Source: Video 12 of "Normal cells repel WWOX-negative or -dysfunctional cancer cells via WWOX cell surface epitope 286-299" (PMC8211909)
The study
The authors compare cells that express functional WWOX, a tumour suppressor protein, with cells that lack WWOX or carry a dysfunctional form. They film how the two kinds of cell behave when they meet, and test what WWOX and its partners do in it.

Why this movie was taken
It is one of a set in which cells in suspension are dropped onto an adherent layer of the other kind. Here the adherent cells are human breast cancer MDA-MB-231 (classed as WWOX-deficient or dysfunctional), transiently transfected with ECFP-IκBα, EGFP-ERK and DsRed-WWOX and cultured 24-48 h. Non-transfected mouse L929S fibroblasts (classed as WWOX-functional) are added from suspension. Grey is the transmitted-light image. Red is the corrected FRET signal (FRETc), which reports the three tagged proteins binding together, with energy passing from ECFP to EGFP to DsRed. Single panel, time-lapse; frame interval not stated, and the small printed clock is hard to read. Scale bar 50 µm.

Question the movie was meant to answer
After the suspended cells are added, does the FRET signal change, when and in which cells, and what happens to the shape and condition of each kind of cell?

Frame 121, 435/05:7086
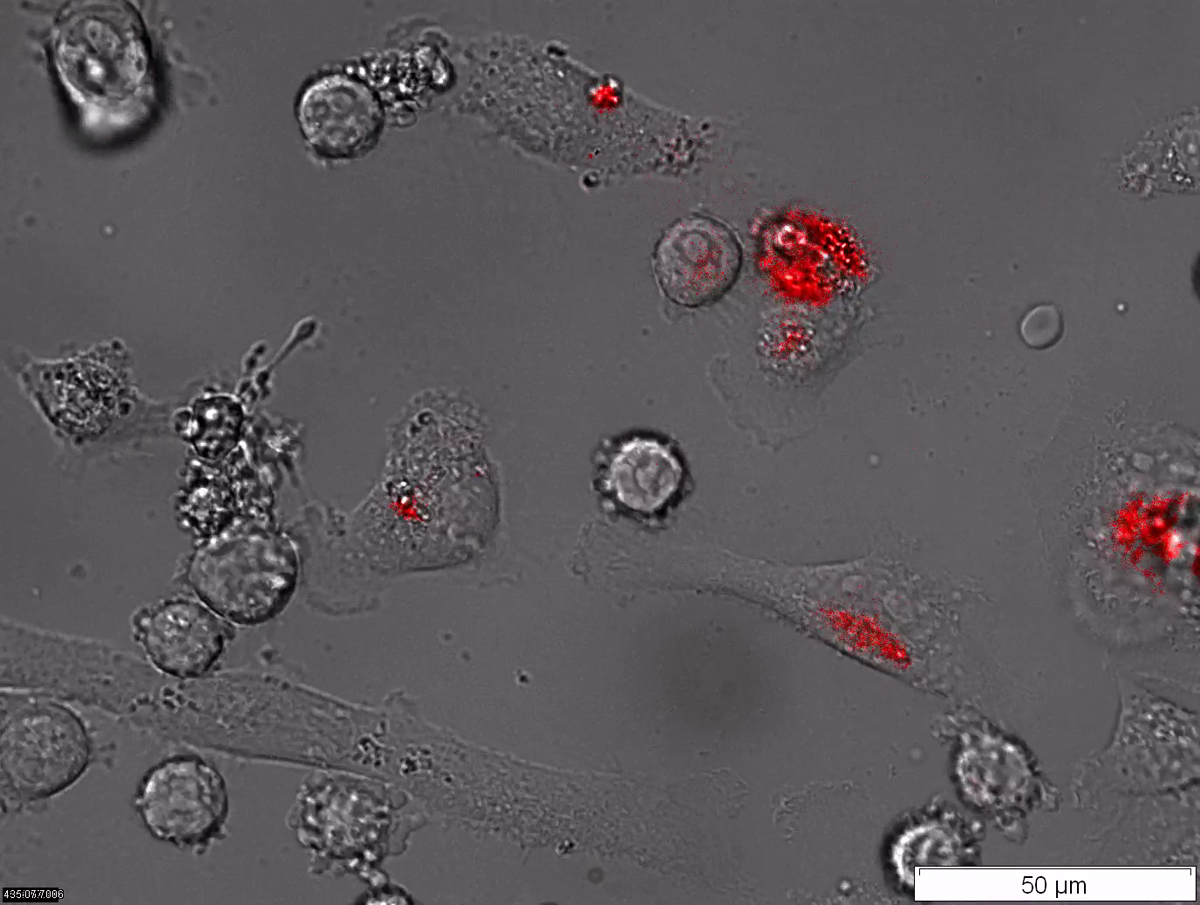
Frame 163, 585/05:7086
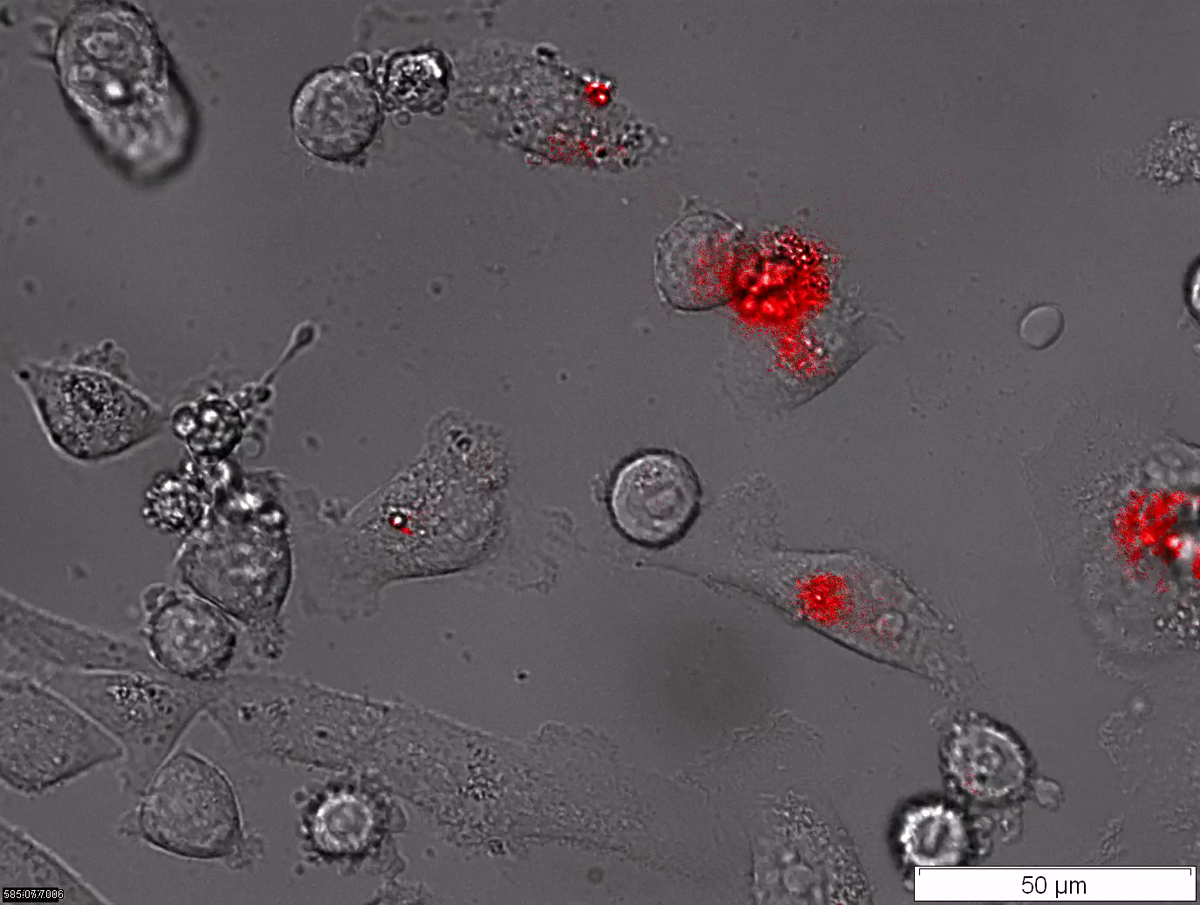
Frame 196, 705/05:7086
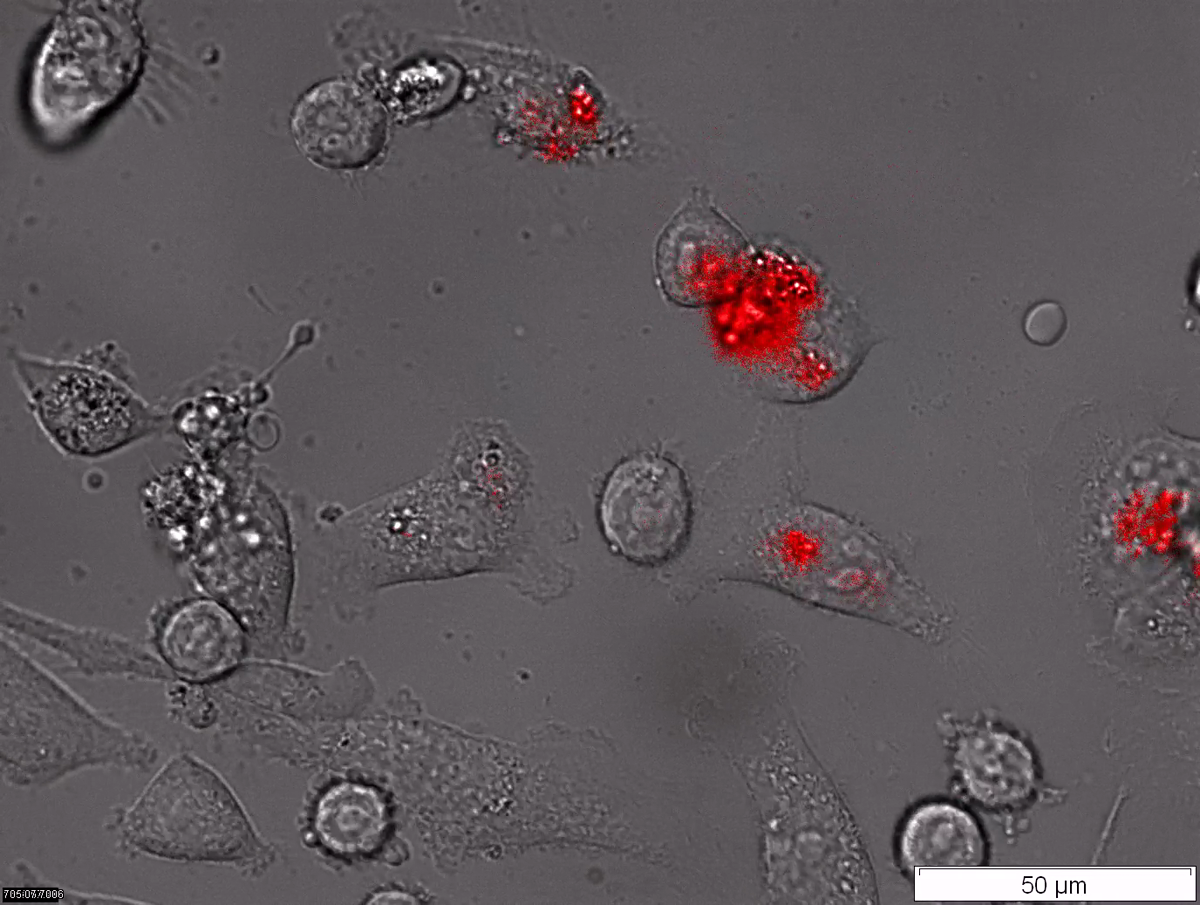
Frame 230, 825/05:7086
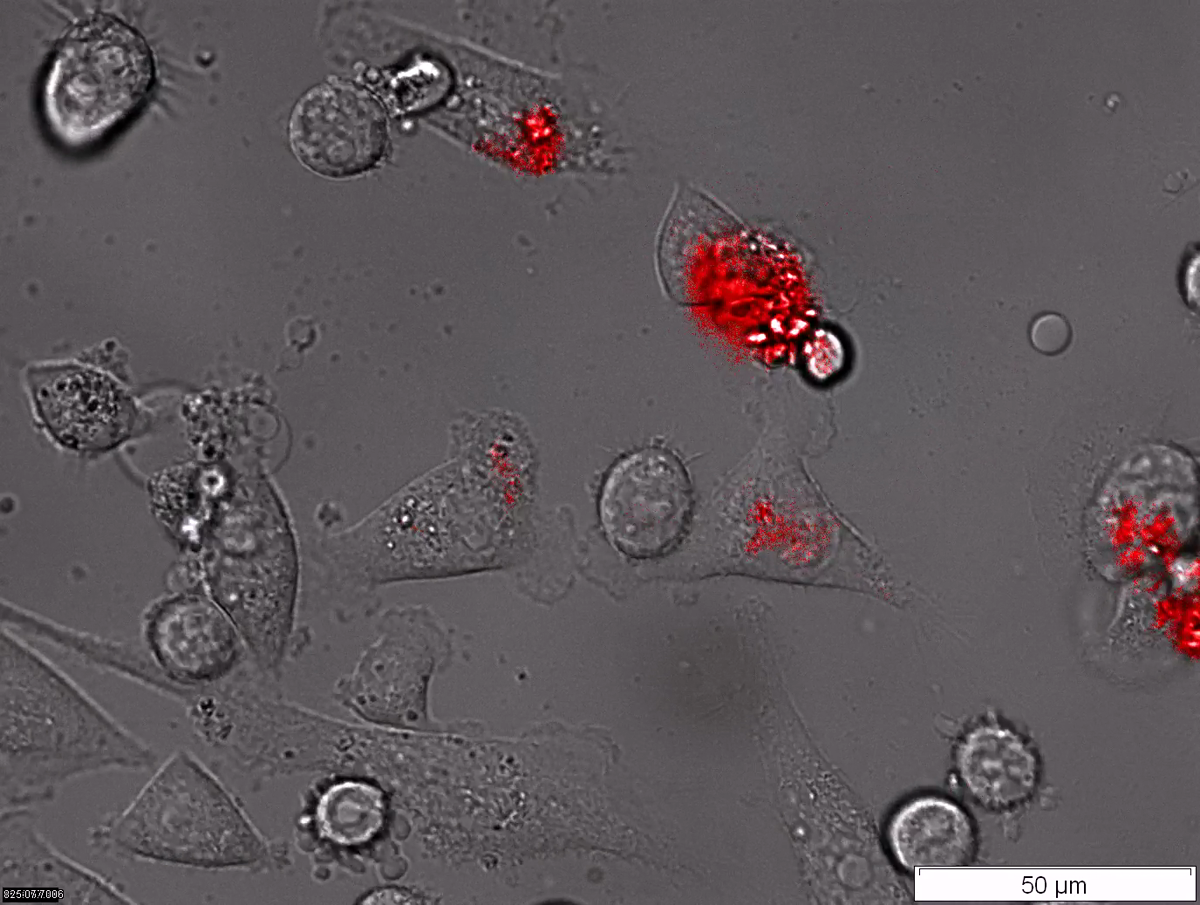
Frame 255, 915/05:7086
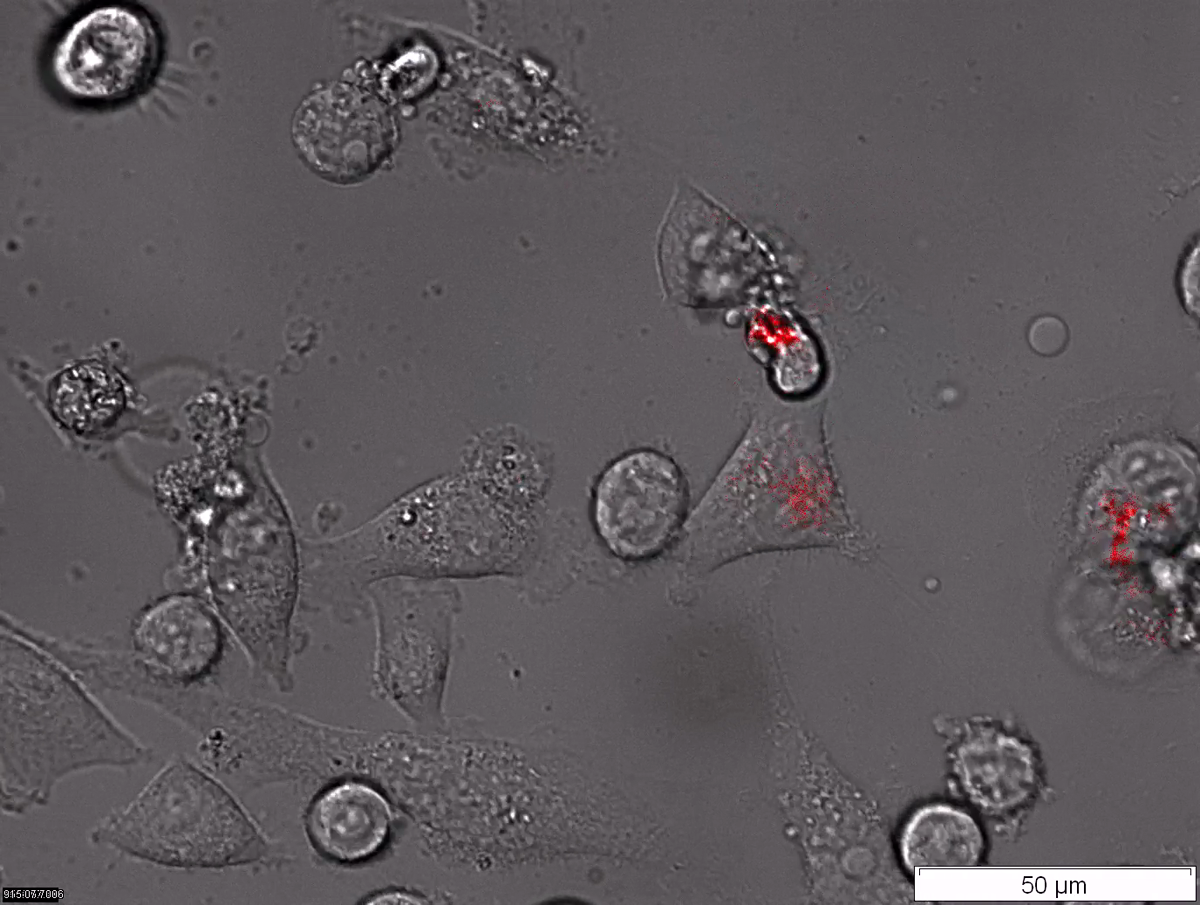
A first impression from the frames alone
A heterotypic pair docks, remodels and may become one body: possible cell-in-cell invasion, engulfment or fusion. Seen: the round cell is separate until about frame 121, then closes against the stellate mass. It draws a point by 196 and becomes an envelope with a straight lower edge. In the pictures where FRETc drops out (frames 255, 338, 380), the vacuolated, granular stellate material lies largely within or under that outline, and by about frame 358 a single rounded vacuolated body is left. I cannot find the two original outlines again after about frame 346. Established: entosis, phagocytosis and fusion can each merge two outlines, and engulfed cells often look vacuolated. Inference: the late enlargement of the 'stellate' FRETc area could be labelled material inside, or shared with, an untagged cell. Simple stacking of two cells remains the plain alternative. The notes treated this as overlap only and did not follow where the two cell bodies went.

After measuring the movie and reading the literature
One round cell appears to enclose glowing clump
In one event in one film, a probable added fibroblast settles beside a brightly signalling clump, which ends up within that cell's outline; this could be swallowing or simple overlap, and a test in depth that would decide between them is missing.

The decisive tests are missing. Without a z-stack, membrane dye, cell label or death marker, enclosure cannot be proved, and the case is one event: 1 of about 10 round cells in frame 1 and 1 of 2 followed docked pairs.

The first reader saw a round cell dock against a red mass and the two become one. Docking and remodelling are real; the cast differs. At frame 1 a granular clump already sits on a flat stellate cell, with a round cell, by appearance newly added L929S, beside it. The flat cell is a separate body. Spread at frame 196, it is replaced 15 minutes later by a blebbing sphere that shrinks to a refractile remnant, still present at the end.

The round cell touches the clump at about 8-9 h, draws out a point and forms a straight lower edge. That edge persists while bright material first straddles it and then lies above it. Traced area rises from 184 to 350 square micrometres by frame 309, and the share of brightest FRETc pixels inside from 0 to 0.75; moving the trace 6 pixels either way leaves 0.70-0.82. When FRETc drops out field-wide at frame 338, granules fill the outline and stop at its edge. The outline can be traced to frame 421, contrary to the first reader.

Several measurements cut the other way. Area falls to 291 and the bright share to 0.53 by frame 371, partly because the refractile body enters the counting box. The texture test fails at 380, and the cell was already textured before contact. FRETc haze exceeds the visible body.

Engulfment by a fibroblast is the best account, at about even odds; a cell spreading under or over a clump is a strong rival. Fusion and entosis have little support. No clear repeat was found in 4 opened movies, of which only 2 show cell bodies and none uses this pair.

Fig. 2f and Supplementary Fig. 6f print the before and after states without comment, and the legends report only FRETc in MDA-MB-231 and L929S death. Fibroblasts engulfing dead cancer-cell bodies is already shown with confocal proof in PMC3344932, and engulfment of dead cells by normal cell lines in PMC6695441. What would be left is local: part of the large late red object may lie in an untransfected cell. No mechanism or WWOX link was tested. Membrane-dyed L929S with z-sections would decide.

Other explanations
1. Overlap: the cell spreads under or over the clump. About 35%. For: one focal plane; edge visible through the mass; haze beyond the outline. Against: later conformity of mass and outline and rounding of the outline.
2. The round cell itself becomes vacuolated and dies while signal or autofluorescence rises in it. About 10%. For: it ends as a rounded vacuolated body; sparse FRETc in it before contact (0.05 of its area at 121). Against: bright granules shift in from outside.
3. Entosis of a live cell. About 2%. Against: the flat live cell rounds and shrinks outside.
4. Fusion. About 2%. Against: no sudden mixing; a separate refractile body stays.
5. Display artefact. About 1%: FRETc drops out field-wide at 255, 338, 380, yet the transmitted images there show the changed outline.

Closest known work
Nearest, PMC3344932 (opened): human primary fibroblasts engulf apoptotic HeLa and Ca Ski bodies through an actin cup, shown by confocal and reduced at 4 C. Same: cancer-cell material entering a fibroblast. Different: human cells, pre-killed bodies, actual proof of entry. Left as new: only a possible single mouse L929S/MDA-MB-231 example and its bearing on one figure panel.
PMC6695441 (opened): 21 normal cell lines, fibroblasts included, engulf dead cells, with z-stacks; homotypic.
PMC7864402, PMC8325834 (abstracts only) and PMC5712531 (abstract only): non-professional phagocytosis in general.
PMC6529460 (opened): same cell pair in migration; passages returned concern fronts meeting, not engulfment.

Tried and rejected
Drift check: the free disc near (1070,400) wanders in both directions and is no landmark, so stage drift was not measured; I used positions relative to the cell's own edge. Green channel: blacked out by FRETc. FRETc area as a body outline: rejected, haze spreads beyond it. Outline placement: moved 6 px in and out; the rise to 309 stays. Fusion as lead reading: rejected. Other videos as replicate or true negative: rejected, other cell types, two without transmitted light. An earlier statement that the fibroblast survives is withdrawn: its condition at the end cannot be told.

